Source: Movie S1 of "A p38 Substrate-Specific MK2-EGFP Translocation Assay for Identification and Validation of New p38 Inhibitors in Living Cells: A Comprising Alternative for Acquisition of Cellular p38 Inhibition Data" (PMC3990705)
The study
The authors made a human U2OS cell line stably expressing the p38 MAP kinase substrate MK2 fused to EGFP (clone #2), and use automated imaging of living cells to screen a library of small molecules for p38 inhibitors.

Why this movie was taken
It is part of setting up the assay before the screen. Live fluorescence imaging in greyscale; the signal is MK2-EGFP, and there is no separate nuclear marker. Four panels, labelled in the frames: top left "activator" (hyperosmotic medium, used to activate the Rac/p38 pathway); top right "inhibitor" (p38 inhibitor SB203580, 10 µM, alone); bottom left "activator + inhibitor" (hyperosmotic medium, immediately followed by 10 µM SB203580); bottom right "control" (DMSO, given as 0.1 mM). Caption: 90 min, one image every 3 min. The counter at the top right of each panel (00 to 28) has no unit and is probably the image number. No scale is given.

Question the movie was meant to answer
Does the distribution of MK2-EGFP within the cells change over time, and does this differ between the four treatments?

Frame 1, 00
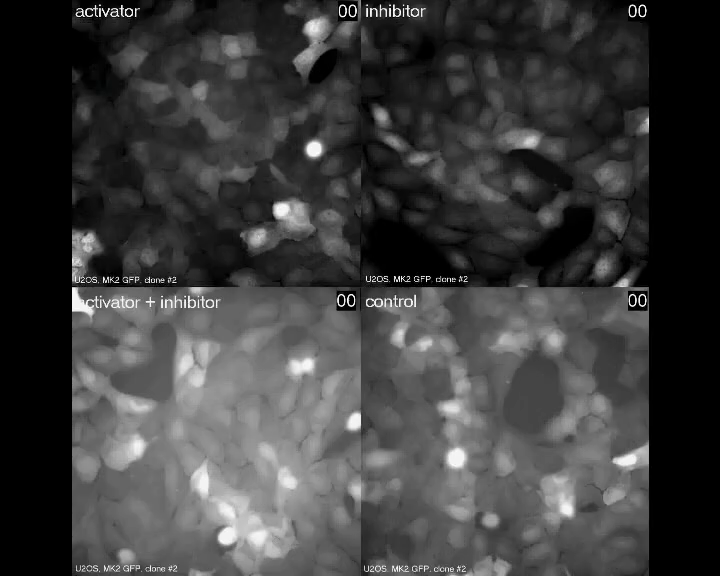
These U2OS cells carry a reporter of p38 activity: MK2-EGFP, whose location follows its phosphorylation. From other work, an import signal keeps MK2 in the nucleus of resting cells, and phosphorylation by p38α/β unmasks an export signal that sends it to the cytoplasm (PMC7504396), probably through CRM1. Hyperosmotic stress shrinks cells and activates p38 through MKK3/6; Rac and MEKK3 are one proposed route, though in HeLa cells ASK1 mattered and Rac1 inhibition did not block activation (PMC9411163). SB203580 occupies the ATP pocket of p38α/β, so it should keep MK2 nuclear even under stress. The experiment tests both steps against a solvent control.

The cells form near-confluent monolayers with a few bare gaps, and expression varies widely between neighbours even though this is one clone. With inhibitor alone, many cells have a rounded, brighter centre, probably the nucleus, within a dimmer cytoplasm, as expected for resting MK2. Many cells in the lower activator monolayer have such centres too, a few with small dark spots that are probably nucleoli, so most of these cells start with MK2 still nuclear. Dimmer cells above them show little contrast either way, so early export there cannot be excluded. Centres are visible but hazier in control and activator + inhibitor cells. The very bright round cells are probably mitotic or detaching. Background differs between panels, so the nuclear-to-cytoplasmic contrast within each cell is the useful readout.

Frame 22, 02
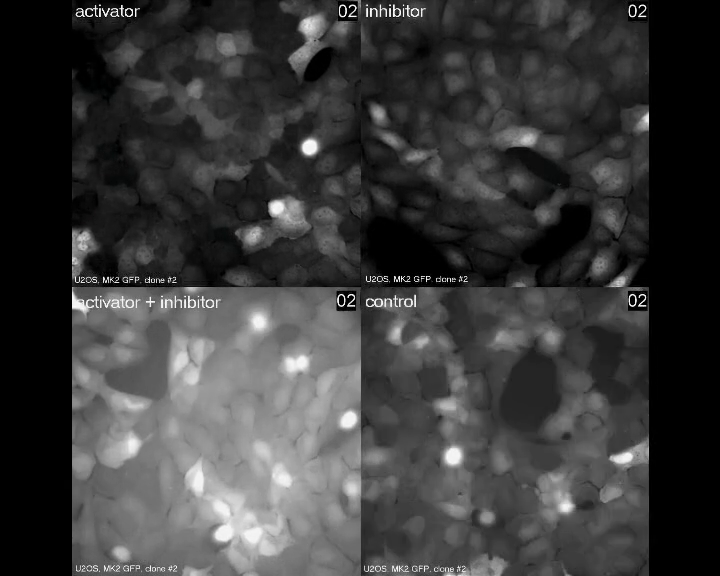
MK2-EGFP has not clearly left the nucleus under any treatment over these two images, about 6 min if the counter is the image number. In the activator panel, the lower cells keep their rounded, MK2-filled centres, and slightly sharper focus brings out more of the small dark spots, probably nucleoli that exclude the protein. Import still balances or exceeds export in these cells. p38 may already be active, because in HeLa cells it is phosphorylated within 15 min of osmotic stress (PMC9411163) and MK2 export must follow that step.

With inhibitor alone, cells keep their brighter centres. Control cells dim together with the bare gaps, so falling background, not MK2 loss, explains it. With activator + inhibitor, haze rises and blurs nuclear contrast, which cannot be read as export. A bright round cell appears there within one image step, probably a loose cell drifting in, since mitotic rounding is slower.

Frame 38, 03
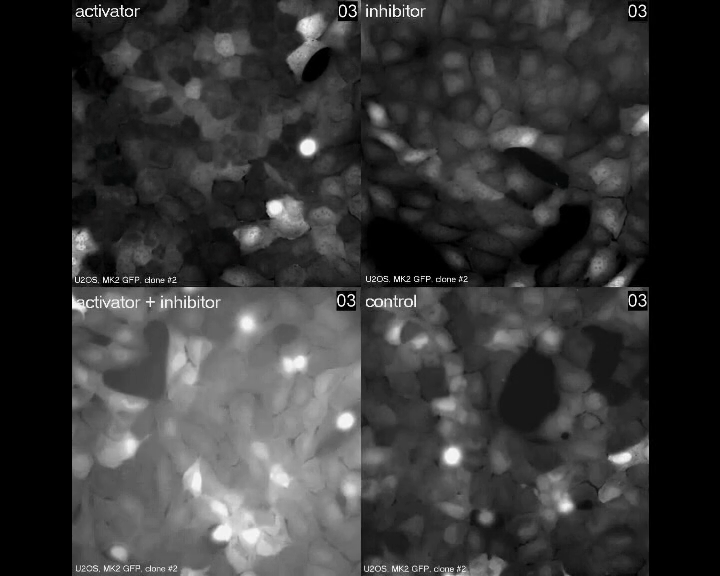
Under hyperosmotic medium, some cells may be starting to export MK2. In a few of the dimmer upper cells, rounded centres now look as dim as or dimmer than the cytoplasm around them, as expected if p38 has phosphorylated MK2 and CRM1 export is outpacing import. Small shifts in focus could produce the same look, and lower cells still hold MK2 in nuclei with dark, probably nucleolar spots, so this is only a tentative onset. Uneven timing would fit cells that differ in reporter level and in how fast p38 activates.

Cells given inhibitor alone keep their brighter centres, so MK2 appears to stay nuclear. Control cells become better defined as the bare gaps darken with them, again a falling background rather than MK2 redistribution. With activator + inhibitor, the haze eases slightly but still hides most nuclei, so blockade cannot yet be judged. The bright round cell there slides past its neighbours, supporting a loose, drifting cell.

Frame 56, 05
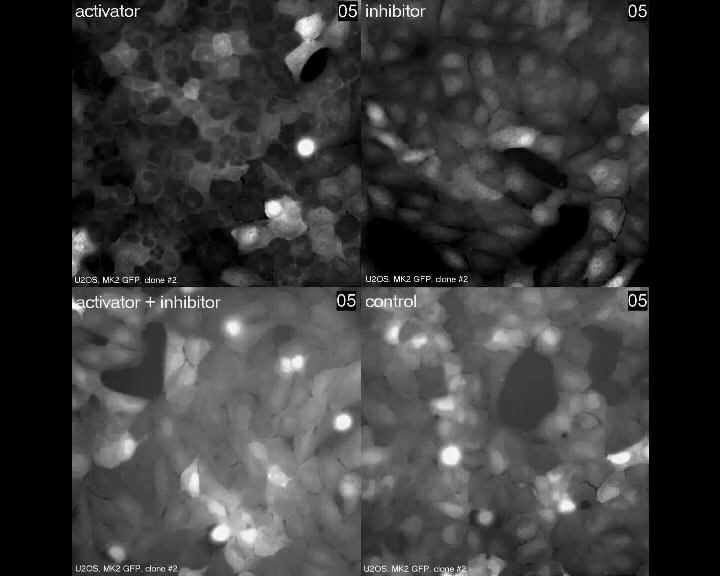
Cells in hyperosmotic medium are now sending MK2 out of the nucleus on a broad scale. Across much of the monolayer, single rounded nuclei have become darker than the cytoplasm around them, so the tentative onset at 03 now looks real. Nuclear loss with cytoplasm still lit points to relocation rather than bleaching or degradation, probably because p38-phosphorylated MK2 is exported by CRM1 faster than it is re-imported. If the counter is the image number, the shift became widespread within about 6 min, fast enough to need no new protein. Several of the brightest cells lack dark nuclei; perhaps abundant reporter outstrips active p38, or their thickness hides the change.

Cells given inhibitor alone keep MK2-rich centres. With activator + inhibitor, the haze falls, yet no comparable field of dark nuclei emerges, an early sign that SB203580 blocks the response, though blur still limits this. Control cells brighten together with the bare gaps, so background explains that rise.

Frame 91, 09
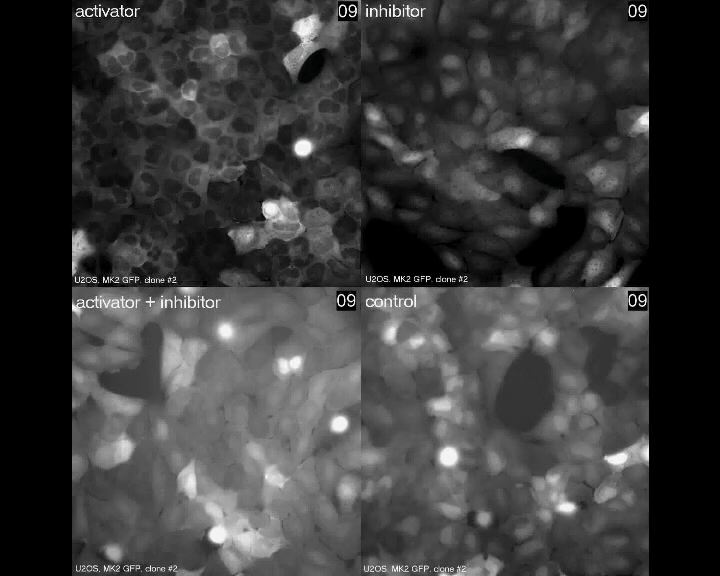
The stressed cells have carried MK2 export close to its limit, and brighter cells are now joining in. Under hyperosmotic medium, nuclei keep darkening after 05 to about two-thirds of the signal around them by 07, then change little to 09, about 27 min if the counter is the image number. Several cells that looked filled at 05, including bright ones in the upper monolayer, now show a dark nucleus ringed by lit cytoplasm. This suggests that at least some high expressers were delayed rather than unresponsive, perhaps because a larger MK2 pool takes longer to phosphorylate and export. Sharper focus may also help reveal them, and a few of the brightest cells still have lit centres. With no sign of nuclear return, p38 probably remains active. Many emptied nuclei are notched or kidney-shaped, as some already were at 05, and several curve around a bright patch of cytoplasm. Water loss could deform them, but export may simply reveal notches that were there before.

Cells given inhibitor alone keep MK2-rich nuclei with dark, probably nucleolar spots; the brightest also have dark dots in the cytoplasm, perhaps vesicles. With activator + inhibitor, some brighter centres persist and no field of dark nuclei forms despite the same osmotic challenge, strengthening the case for p38-dependent export, though haze hides many nuclei. Control cells show no clear redistribution.

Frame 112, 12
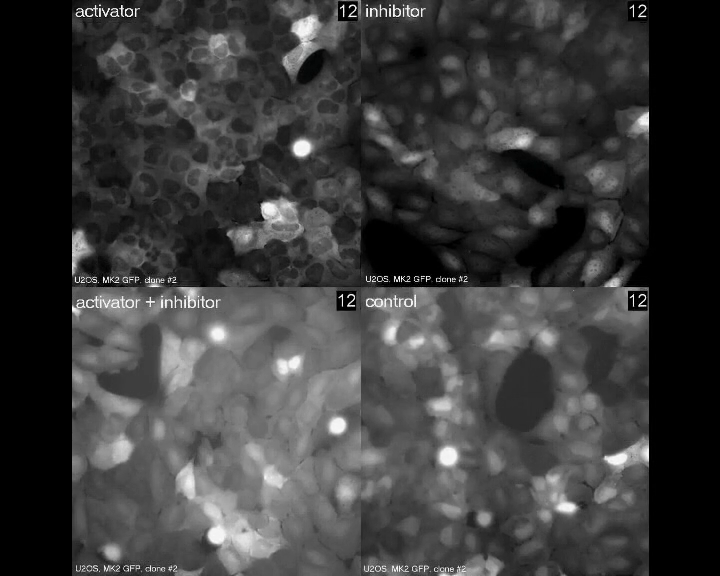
The stressed cells hold MK2 in the cytoplasm, so export has passed from onset into a sustained phase. Under hyperosmotic medium, the dark nuclei persist across the monolayer with no clear refilling, which implies that p38 is still keeping export ahead of import. The same nuclei stay notched or kidney-shaped, so the movie gives no sign that the cells are regaining volume; in HeLa cells that recovery takes about 2 h (PMC9411163). Within the brightest lower cluster, nuclei dimmer than their cytoplasm sit beside a cell whose centre stays lit, so even neighbours differ.

With activator + inhibitor, cells still form no field of dark nuclei. Instead, a small irregular gap opens in the central monolayer: a dark point at 10 becomes, by 12, a cleft nearly as dark as bare substrate. Cells probably pulled apart there, or one detached. It is not an emptied nucleus, and one gap cannot be assigned to either treatment.

Cells given inhibitor alone keep MK2-rich nuclei, and control cells show no clear redistribution.

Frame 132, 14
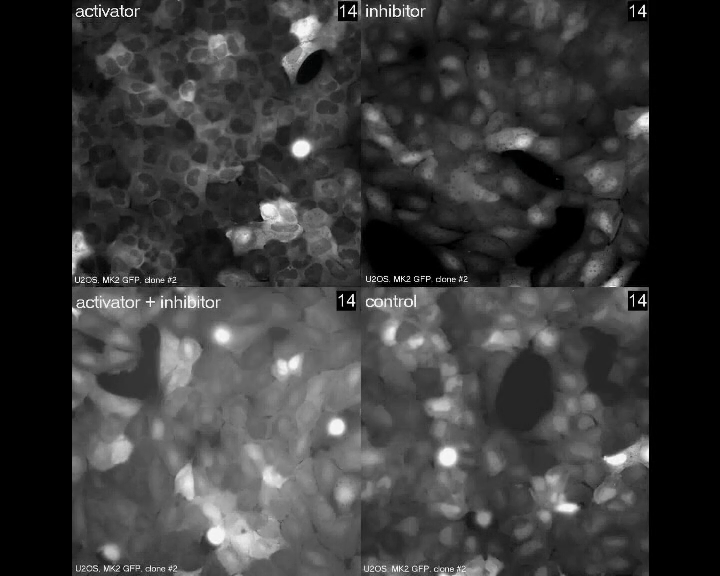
The stressed cells are holding MK2 in the cytoplasm at a near-steady level. Under hyperosmotic medium, nuclei stay darker than the surrounding cytoplasm, with no visible refilling about 42 min into imaging if the counter is the image number. This plateau probably reflects continuing p38 activity, with MK2 still shuttling but export outweighing import. In the brightest lower cluster, a cell with a lit centre still sits beside one with a dimmer nucleus, so it lags most of its neighbours by tens of minutes.

With activator + inhibitor, a bright cell beside the large gap now shows a distinct, brighter oval centre, probably an MK2-rich nucleus, as expected if SB203580 keeps p38 from driving export; focus may have helped reveal it. The small central gap softens at its edges but stays darker than the monolayer, perhaps because thin margins of neighbouring cells are spreading over it. A touching pair of bright cells, rounded at 00, has become angular and broader; they are probably recent daughters flattening back onto the substrate.

Inhibitor-only and control cells show no clear redistribution.

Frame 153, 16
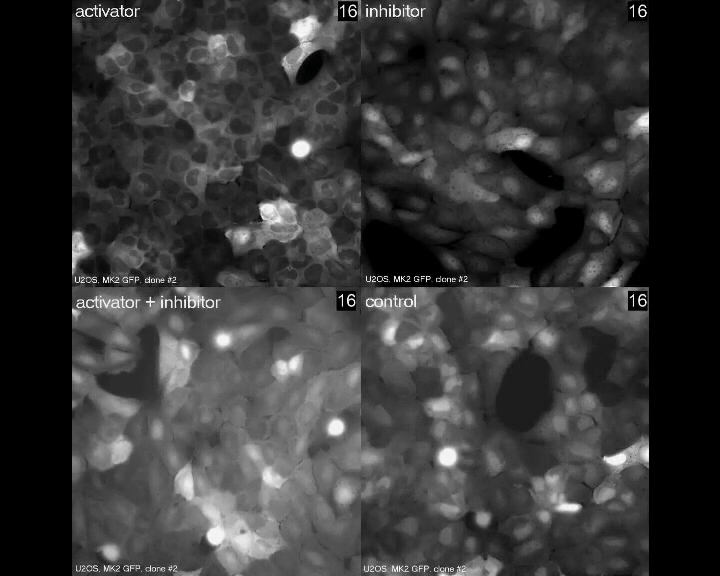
The stressed cells stay on their plateau, with MK2 still mostly cytoplasmic about 48 min into imaging if the counter is the image number. Under hyperosmotic medium, the dark, often notched nuclei neither refill nor clearly empty further, so p38 signalling is probably sustained and continues to balance export against re-import. The exceptional cell in the brightest cluster is beginning to change: its lit centre dims over 15 and 16 while the cytoplasm around it stays bright, so the two are now almost equal. That is the pattern of late net export, although a small focus change could add to it.

With activator + inhibitor, the cell beside the large gap still has an MK2-rich centre, now smaller and brighter. That argues against delayed export in this cell and fits continued p38 block by SB203580, although a focus change or the cell rounding up could also sharpen the centre. A soft, round bright patch appears just above this cell; it may be another nucleus coming into focus or a loose cell drifting in.

Cells given inhibitor alone keep nuclear MK2. Control cells show no clear redistribution; their bare gaps darken, indicating falling background.

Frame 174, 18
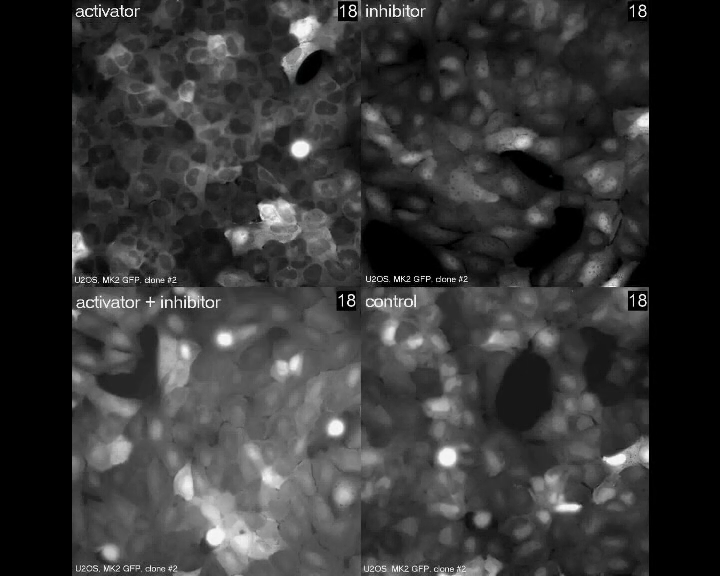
The stressed cells keep MK2 largely cytoplasmic, and one of the last bright holdouts is now losing it from the nucleus. Under hyperosmotic medium, the cell with the lit centre in the brightest cluster continues the dimming that began at about 15, and its rounded interior is now no brighter than its rim. This is the pattern expected if p38 is finally driving net export there, though a small focus change could also unmask a nucleus already partly emptied. The adjoining cell at the cluster's lower edge keeps a lit centre, but a dim arc borders one side of it. Elsewhere notched dark nuclei cup bright cytoplasm in the same way, so this centre may be cytoplasm rather than an MK2-rich nucleus. Dark nuclei persist without refilling across the monolayer, about 54 min into imaging if the counter is the image number.

With activator + inhibitor, the cell beside the large gap keeps its bright centre, consistent with continued p38 block. The soft patch above it has stayed put, favouring an out-of-focus nucleus over a drifting cell. Inhibitor-only cells keep nuclear MK2, and a dark cleft that emerged at about 14 is widening beside one of their nuclei. It may be a gap between retracting neighbours or a vacuole. Control cells show no clear redistribution.

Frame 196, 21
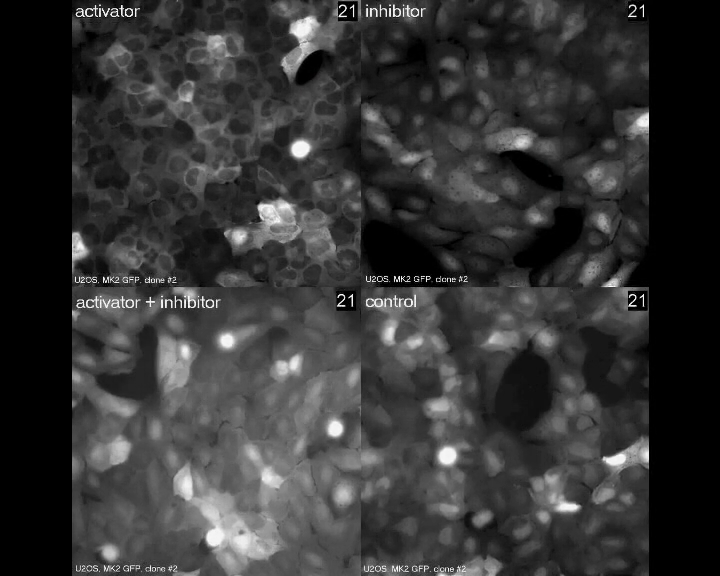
The stressed cells show no visible recovery. Under hyperosmotic medium, dark nuclei persist across the monolayer about 63 min into imaging if the counter is the image number, so p38 probably still keeps MK2 export ahead of import. The late-responding cell in the brightest cluster now has an interior slightly dimmer than its rim, which makes a passing focus change less likely. Its neighbour at the cluster's lower edge keeps a lit centre, whether nuclear or cytoplasmic.

With activator + inhibitor, no field of dark nuclei appears, and the cell beside the large gap keeps its bright centre. SB203580 therefore appears to sustain its block rather than merely delay export, at least where nuclei can be seen.

In the control, one rounded cell in the lower monolayer lengthens between 19 and 21, until it is about 1.6 times as long as wide. It may be a mitotic cell starting to divide, but a loose cell tilting would look similar. Control and inhibitor-only cells otherwise show no clear redistribution.

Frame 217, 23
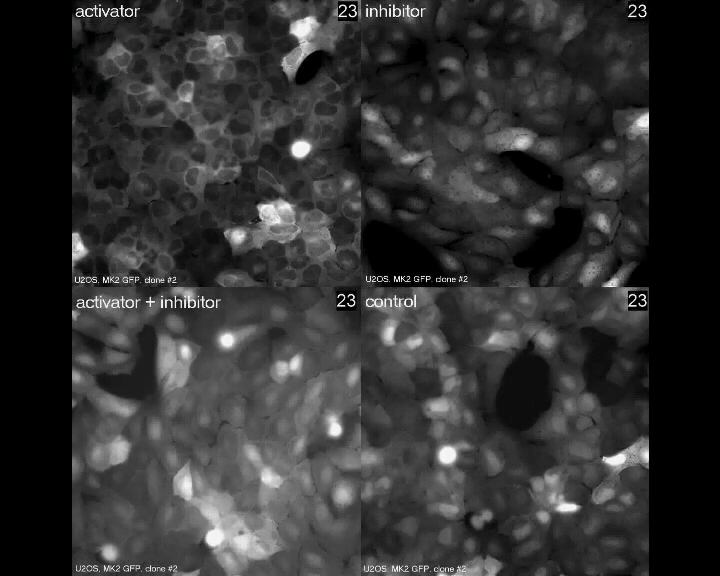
In the control, the cell that elongated by 21 now looks pinched into two lobes of similar size. This strengthens the case for division over a loose cell tilting: its cleavage furrow is probably closing and sharing the MK2-EGFP between two daughters. If the counter is the image number, about 6 min from elongation to furrowing fits anaphase passing into cytokinesis.

With activator + inhibitor, a bright round cell near the panel's edge, round since about 05, abruptly gains a dimmer, ragged lobe. It could be a division tilted out of the focal plane, blebbing of a dying cell, or an overlapping loose cell; one image cannot decide, and one cell cannot be tied to treatment. More MK2-rich oval centres emerge in the central monolayer as haze and focus shift, adding support for a lasting p38 block.

The stressed cells keep their dark nuclei, and the late responder and its lit neighbour are unchanged, so export still outweighs import. Inhibitor-only cells keep MK2 nuclear; beside one nucleus, the dark cleft has grown and the nucleus now curves over it.

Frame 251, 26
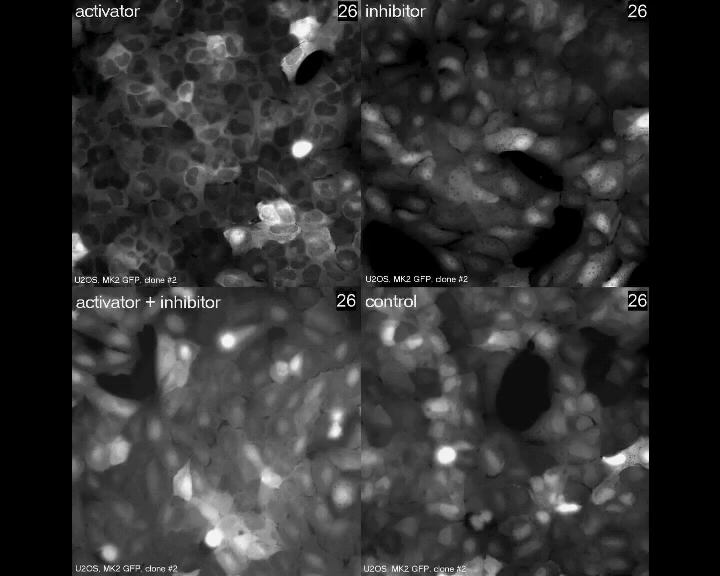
The p38 response has settled in all four treatments, and the visible events are now in single rounded cells. With activator + inhibitor, the cell that gained a ragged lobe by 23 becomes two bright lobes of similar size joined at a narrow waist. The equal lobes make cytokinesis the likelier reading, with the early asymmetry perhaps due to tilt or to polar blebs; apoptotic fragmentation is not excluded. If it is division, SB203580 under osmotic stress did not stop this cell from cleaving.

Under hyperosmotic medium, the very bright round cell lengthens steadily from about 23 and is now clearly oval, about 1.4 times as long as wide. It may be entering anaphase, though no furrow is visible and a loose cell tilting would look similar. Around it, nuclei stay dark about 78 min into imaging if the counter is the image number, so export still outweighs import.

The control's probable daughters remain side by side. Inhibitor-only cells, and the nuclei that can be resolved with activator + inhibitor, keep their MK2.

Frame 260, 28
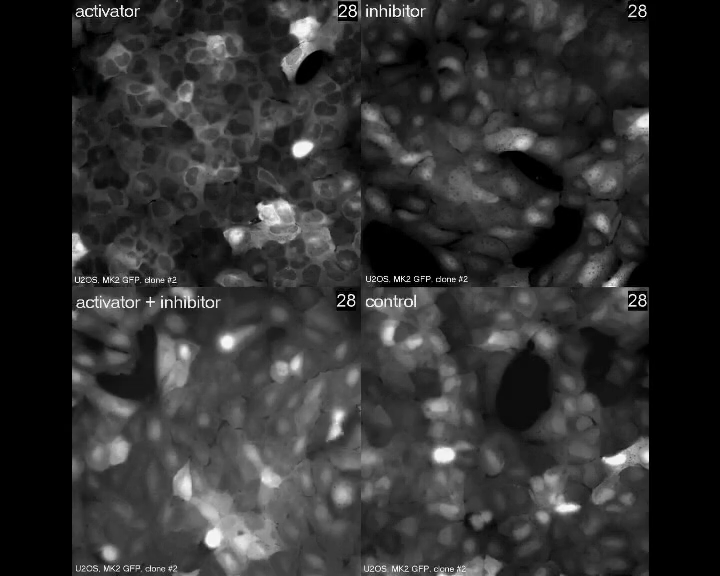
The monolayer ends the movie with p38 signalling still dividing the treatments. Under hyperosmotic medium, nuclei remain darker than their cytoplasm about 84 min into imaging if the counter is the image number, so MK2 export shows no visible adaptation. Inhibitor-only cells, and the resolvable nuclei with activator + inhibitor, still hold MK2. Control cells do too, and their nuclei stand out better than at 00, mainly because haze has fallen. Together this supports p38-dependent export that SB203580 blocks, although haze limits the combined treatment.

With inhibitor alone, the cleft beside one nucleus is now broad and very dark, and that nucleus has become a crescent around it. A vacuole could press on the nucleus this way; in other work SB203580 causes vacuoles through off-target effects, within 24 h (PMC3154272). A widening gap between retracting neighbours is as likely, and it is one cell.

With activator + inhibitor, the two-lobed cell becomes more angular and its waist shallower. The probable daughters may be starting to flatten and re-adhere, pressed together, after cytokinesis; furrow regression or a blebbing, dying cell could look similar.

In the control, another very bright round cell becomes elongated, possibly entering anaphase, though no furrow shows and tilting is possible. The oval cell under hyperosmotic medium still shows no furrow, so its suggested anaphase entry remains unconfirmed.

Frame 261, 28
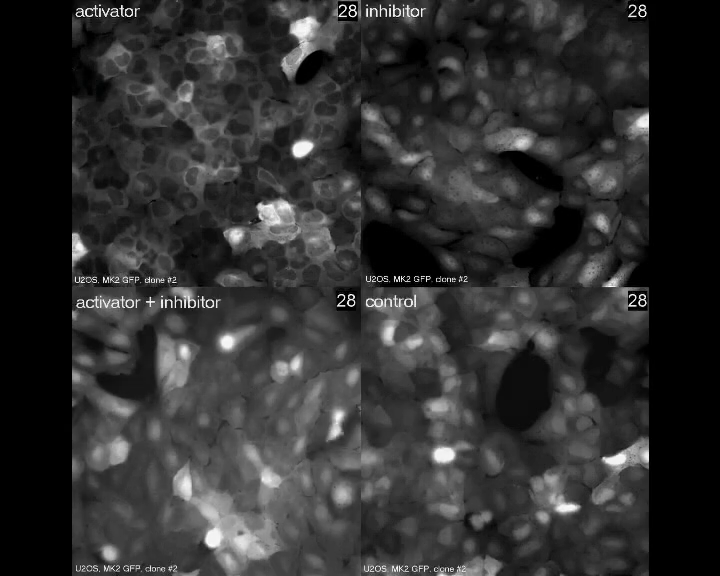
The cells show no new change here: the counter stays at 28 and every cell looks the same, so this is almost certainly the last image held on screen. It adds no evidence that the export plateau lasts longer, and the suspected divisions remain unresolved.

The final state still answers the main question. Most cells under hyperosmotic medium have nuclei darker than their cytoplasm, whereas cells given inhibitor alone, control cells, and the resolvable ones with activator + inhibitor have MK2-rich centres. This fits p38-driven MK2 export that SB203580 prevents. The movie does not measure p38 activity or MK2 phosphorylation, however, so that mechanism rests on other work and on the inhibitor's selectivity. Whether MK2 would return to the nucleus as cells adapt, or once the stress is removed, also stays open.

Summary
MK2-EGFP shuttles between nucleus and cytoplasm, and its balance reports p38 activity. From other work, resting MK2 is mainly nuclear; phosphorylation by p38 unmasks an export signal that sends it out (PMC7504396), probably through CRM1.

Times assume the counter is the image number. At 00 no treatment showed clear nuclear emptying. Under hyperosmotic medium, export began tentatively at 03 (9 min), was widespread by 05 (15 min) and was nearly complete by 07 to 09 (21 to 27 min), when nuclei held about two-thirds of the signal around them. Brighter cells joined by 09, and one holdout dimmed between about 15 and 18 (45 to 54 min). Emptied nuclei did not visibly refill by 28 (84 min), so export probably continued to outweigh import.

Cells given SB203580 alone kept MK2-rich nuclei. With both treatments, no field of dark nuclei formed, and more MK2-rich nuclei became resolvable from 14 onward, as expected if p38 drives the export. Control cells kept MK2-rich centres that grew clearer as haze fell. A few rounded cells divided or seemed to.

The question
Yes: MK2-EGFP redistributes, and the treatments differ. Cells in hyperosmotic medium move it from nucleus to cytoplasm, clearly by 05 and lastingly at 16, 23 and 28. Centres that are bright at 02 lose most of their contrast over the cytoplasm by 09 in this treatment only (ratio about 1.3 to 1.15); in the other three it is higher at 28 than at 02. Cells given inhibitor alone keep MK2 nuclear throughout, and so do control cells. With activator + inhibitor, the stress no longer produces dark nuclei, and more MK2-rich centres are resolvable at 23 and 28.

The movie answers clearly for hyperosmotic medium and inhibitor alone, well for the control once its haze falls, and only partly for the combined treatment, where haze hides many nuclei until late. Each treatment is one field, without a nuclear marker, and p38 activity is inferred.

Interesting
1. Neighbouring cells of one clone respond differently. In the brightest stressed cluster, one cell's centre dims only between about 15 and 18, long after most nuclei emptied. Another keeps a lit centre to 28, but a dim arc beside it suggests that the centre may be cytoplasm cupped by a notched nucleus. Excess reporter may outstrip p38 or export; cell thickness could mimic this. Moderately sure of the delay. Test: confocal nuclear-to-cytoplasmic ratios against expression level, with phospho-MK2 staining.

2. Many stressed nuclei look kidney-shaped or notched from 05 to 28, with no visible rounding, whereas inhibitor-only nuclei mostly look smoother. One bright patch that such a nucleus curves around was already visible before export, so export may merely reveal existing notches; water loss may also deform them. Fairly sure of the shape, unsure of the cause. Test: a lamin or histone marker before and after stress, with and without SB203580.

3. A combined-treatment cell forms two similar lobes between 23 and 26, resembling the control cell that pinches by 23. Cytokinesis may therefore proceed despite stress and p38 inhibition, but apoptosis is possible. Low confidence. Test: a histone marker and caspase reporter, counting mitotic outcomes across many fields.

4. With inhibitor alone, a dark cleft grows beside one nucleus from about 14, and that nucleus is a crescent by 28. It may be a gap between neighbours or a vacuole, since SB203580 can cause vacuoles off target (PMC3154272). Low confidence, one cell. Test: membrane and lysosome markers, with a p38 inhibitor of another chemical class.

